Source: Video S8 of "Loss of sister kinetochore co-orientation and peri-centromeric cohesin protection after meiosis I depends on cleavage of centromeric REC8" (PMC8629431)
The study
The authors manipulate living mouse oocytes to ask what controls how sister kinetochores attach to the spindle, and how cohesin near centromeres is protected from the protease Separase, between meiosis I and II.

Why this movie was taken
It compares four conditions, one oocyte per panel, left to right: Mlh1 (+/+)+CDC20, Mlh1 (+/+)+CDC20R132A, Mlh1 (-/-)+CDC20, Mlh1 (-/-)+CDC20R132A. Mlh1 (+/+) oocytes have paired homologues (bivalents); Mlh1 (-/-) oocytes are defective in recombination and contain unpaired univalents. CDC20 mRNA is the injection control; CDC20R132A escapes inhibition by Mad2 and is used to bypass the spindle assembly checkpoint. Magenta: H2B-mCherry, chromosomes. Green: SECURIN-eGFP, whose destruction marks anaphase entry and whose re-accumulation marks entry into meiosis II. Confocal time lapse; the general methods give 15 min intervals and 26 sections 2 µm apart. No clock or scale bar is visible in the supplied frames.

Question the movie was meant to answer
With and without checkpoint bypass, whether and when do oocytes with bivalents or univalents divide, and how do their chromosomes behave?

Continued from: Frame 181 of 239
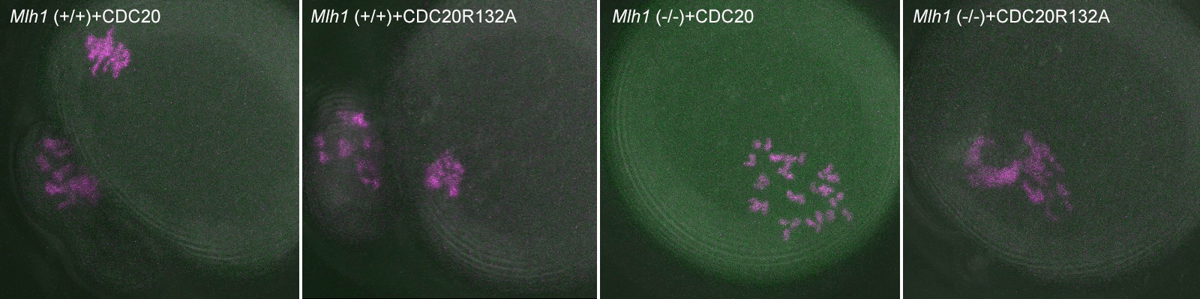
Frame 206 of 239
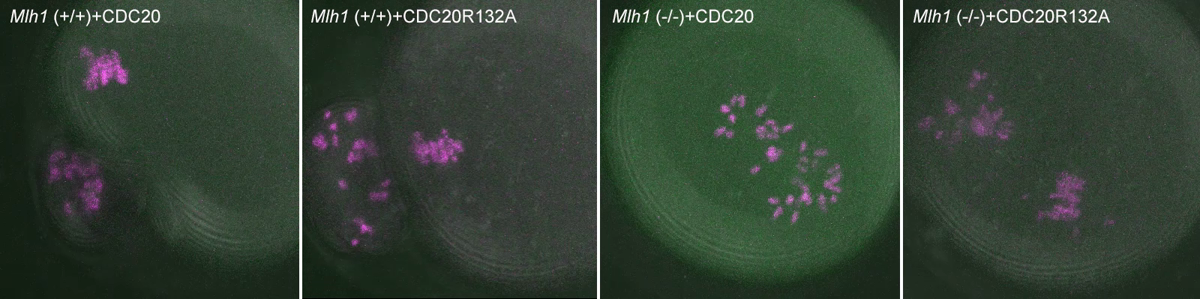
The *Mlh1* (-/-)+CDC20R132A egg now gathers its chromosomes into a plate-like block, probably as a meiosis II spindle aligns them. The egg set first separates from the outgoing set, then draws from a loose cluster into a ragged bar, with a faint body still outside it. If this is true biorientation, many of its chromosomes probably kept both sisters through anaphase I, because single chromatids have no partner to pull against. The outgoing set breaks into scattered bodies within the cell outline, and no polar body stands outside it as in the two *Mlh1* (+/+) cells. Cytokinesis therefore probably failed, unless a polar body lies above or below the egg. SECURIN-eGFP peaks near frame 196, having regained about a quarter of its loss, then eases.

Both *Mlh1* (+/+) eggs also draw their chromosomes into compact, elongated groups with ragged edges, approaching metaphase II arrangement, while polar-body chromosomes disperse most widely in the bypassed cell. The control's Securin levels off at about half its meiosis I level, while the bypassed egg's stays at its low.

The *Mlh1* (-/-)+CDC20 univalents shuffle, and some finally move off into a second loose group. Securin stays high, so this is probably drift along the spindle rather than anaphase.

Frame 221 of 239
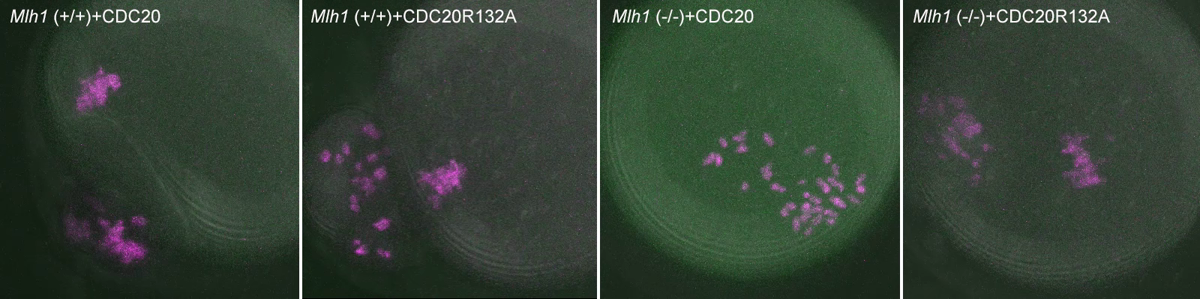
The three cells that passed anaphase I seem to be settling into a meiosis II arrest. Each keeps its egg chromosomes in one ragged, compact group that only turns and reshapes, and none starts a second separation. In normal mouse eggs, EMI2 holds the APC/C off at metaphase II until fertilisation (PMC1794241). The control and the *Mlh1* (-/-)+CDC20R132A egg hold part of their recovered Securin, easing only slightly. The *Mlh1* (+/+)+CDC20R132A egg stays near its low without dividing again; CDK1-cyclin B, which can also restrain Separase in meiosis II (PMC7993350), might be enough.

The *Mlh1* (-/-)+CDC20R132A plate loosens, with a body lying outside it, then regathers into a tighter bar without a clear outlier. Its chromosomes probably still exchange attachments before the plate re-forms, which modestly supports many having kept both sisters, although view angle contributes.

Polar-body chromosomes stay dispersed as separate bodies in the bypassed *Mlh1* (+/+) cell but draw into a denser mass in the control.

In *Mlh1* (-/-)+CDC20, the smaller univalent group disperses into a loose trail, while most univalents crowd toward one side near the cortex. Securin stays high, which supports drift over anaphase and continued checkpoint arrest.

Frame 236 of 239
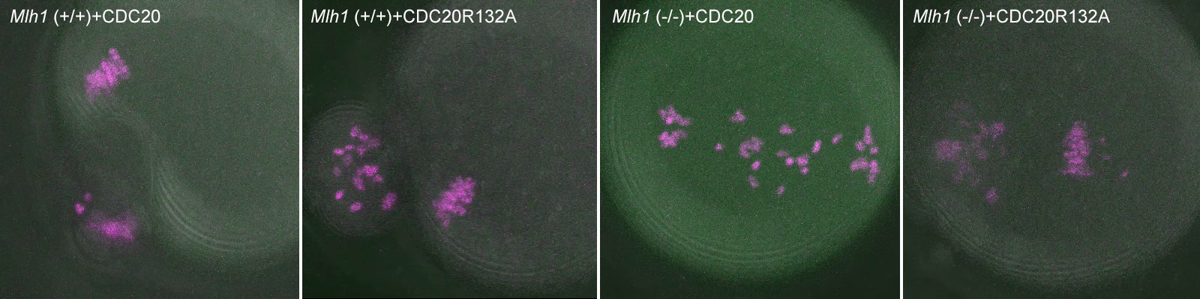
The univalents in *Mlh1* (-/-)+CDC20 now stretch across about four fifths of the oocyte while the cell stays arrested. They open progressively from one crowd with a trail into a cluster at each end and loose bodies between. SECURIN-eGFP ends within about 7% of its peak, so this is not a Securin-destroying anaphase. The end clusters are probably univalents held by one pole only. In other *Mlh1* (-/-) oocytes, univalents move back and forth along the spindle (PMC3898714); a spindle that has also lengthened could explain the reach, but microtubules are not labelled. Monopolar attachment and perhaps pole separation therefore fit better than simple drift.

The *Mlh1* (-/-)+CDC20R132A egg tightens its chromosomes into a narrow, edge-on plate, with one or two faint bodies off to one side. Most chromosomes probably have bioriented sisters; the outliers could be single chromatids, which H2B-mCherry cannot identify. The outgoing set stays scattered inside the cell outline.

Both *Mlh1* (+/+) eggs keep compact groups near the cortex, consistent with metaphase II arrest. The control's polar-body chromatin draws into a bar with two bodies apart, perhaps on a residual spindle. Its egg keeps the Securin it recovered, and the sudden brightening of the whole panel at the end is in the transmitted-light image rather than the reporter.

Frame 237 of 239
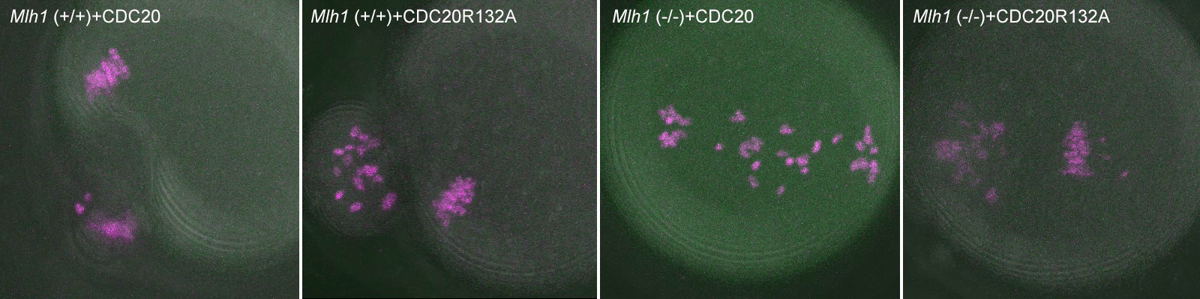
None of the four cells visibly changes. Even individual chromosome arms in the *Mlh1* (+/+)+CDC20R132A egg keep the same outline, so these two frames show the same acquired time point. The stillness therefore says little about how stable the attachments are, and it adds no independent evidence for metaphase II arrest.

The contrast between the *Mlh1* (-/-) cells stands. With CDC20, the univalents remain strung across an undivided oocyte with high SECURIN-eGFP, as expected if Mad2 still restrains the APC/C. With CDC20R132A, the chromosomes have been through anaphase, and the egg holds one set mostly in a narrow plate, with a faint outlier, while the other set lies scattered within the same cell outline. The control egg holds more SECURIN-eGFP than the other two, because it rebuilt the most after anaphase and has kept it.

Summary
In meiosis I, Mad2 restrains CDC20 until attachments satisfy the checkpoint; APC/C-CDC20 then destroys Securin, freeing Separase to cut arm cohesin. The file holds 48 acquired time points of five frames each, so 15 min intervals would make it about 12 h long. All four oocytes condensed their chromosomes by frame 16 and sorted them through a long prometaphase. *Mlh1* (+/+)+CDC20R132A lost SECURIN-eGFP from about frame 76, parted its homologues at 96 (4.75 h) and extruded a polar body by 111, with laggards. The control lost Securin from about 106 and divided at 126–131 (about 6.5 h) without visible laggards. *Mlh1* (-/-)+CDC20R132A lost Securin from about 116 and split its univalents at 141 (7 h), but its polar body probably retracted by 181. *Mlh1* (-/-)+CDC20 never entered anaphase; its univalents kept rearranging and finally spread across about four fifths of the cell with Securin near its peak. After anaphase the eggs individualised their chromosomes as Securin returned, to about half its earlier level in the control, a quarter in the bypassed univalent egg, and only briefly to about 15% in the bypassed bivalent egg. All three then held compact groups or a plate to the end, consistent with metaphase II arrest.

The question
The movie answers clearly for these four cells, but with one oocyte per condition. Bivalents divide with the checkpoint intact and about 1.5 h earlier with bypass. Univalents enter anaphase only with bypass; without it the cell stays in meiosis I to frame 237. Checkpoint inhibition of CDC20 therefore probably holds the univalent oocyte, as in earlier work on *Mlh1* (-/-) oocytes (PMC3898714). Bypassed univalents separate into two groups without first forming a plate, and the egg set later forms a narrow plate (206–237). H2B-mCherry cannot show whether sisters separated at anaphase I. Securin re-accumulation coincides with chromosome individualisation in each of the three cells (about 141, 156 and 171), so both mark meiosis II entry.

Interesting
First, the bypassed univalent egg formed a plate with only one or two outliers (206, 237). Many chromosomes may have kept both sisters, implying surviving centromeric cohesin; dyads bioriented on meiosis II spindles after the same treatment in earlier work (PMC3898714). Moderately sure; counting kinetochores and staining REC8 in chromosome spreads would test it.

Second, the bypassed bivalent egg regained little Securin and lost it again (141–181) without a second anaphase. CDC20R132A may keep the APC/C partly active in meiosis II while CDK1-cyclin B restrains Separase. The univalent egg with the same mutant regained more, so dose or cell-to-cell variation could also explain it. Low confidence; following Securin and cyclin B1 in many eggs with measured CDC20R132A levels would help.

Third, bypass did not act immediately. The univalent oocyte lost Securin about 2 h after the bivalent one, and only about 30 min of that comes from later condensation; counted from condensation, its anaphase came no earlier than the control's. Something besides Mad2, perhaps rising CDK1 activity or mRNA dose, may set APC/C onset. Its probable cytokinesis failure fits the failure seen in about a quarter of such oocytes (PMC3898714), but a polar body hidden above or below the egg would look the same; a membrane marker imaged in three dimensions would decide.

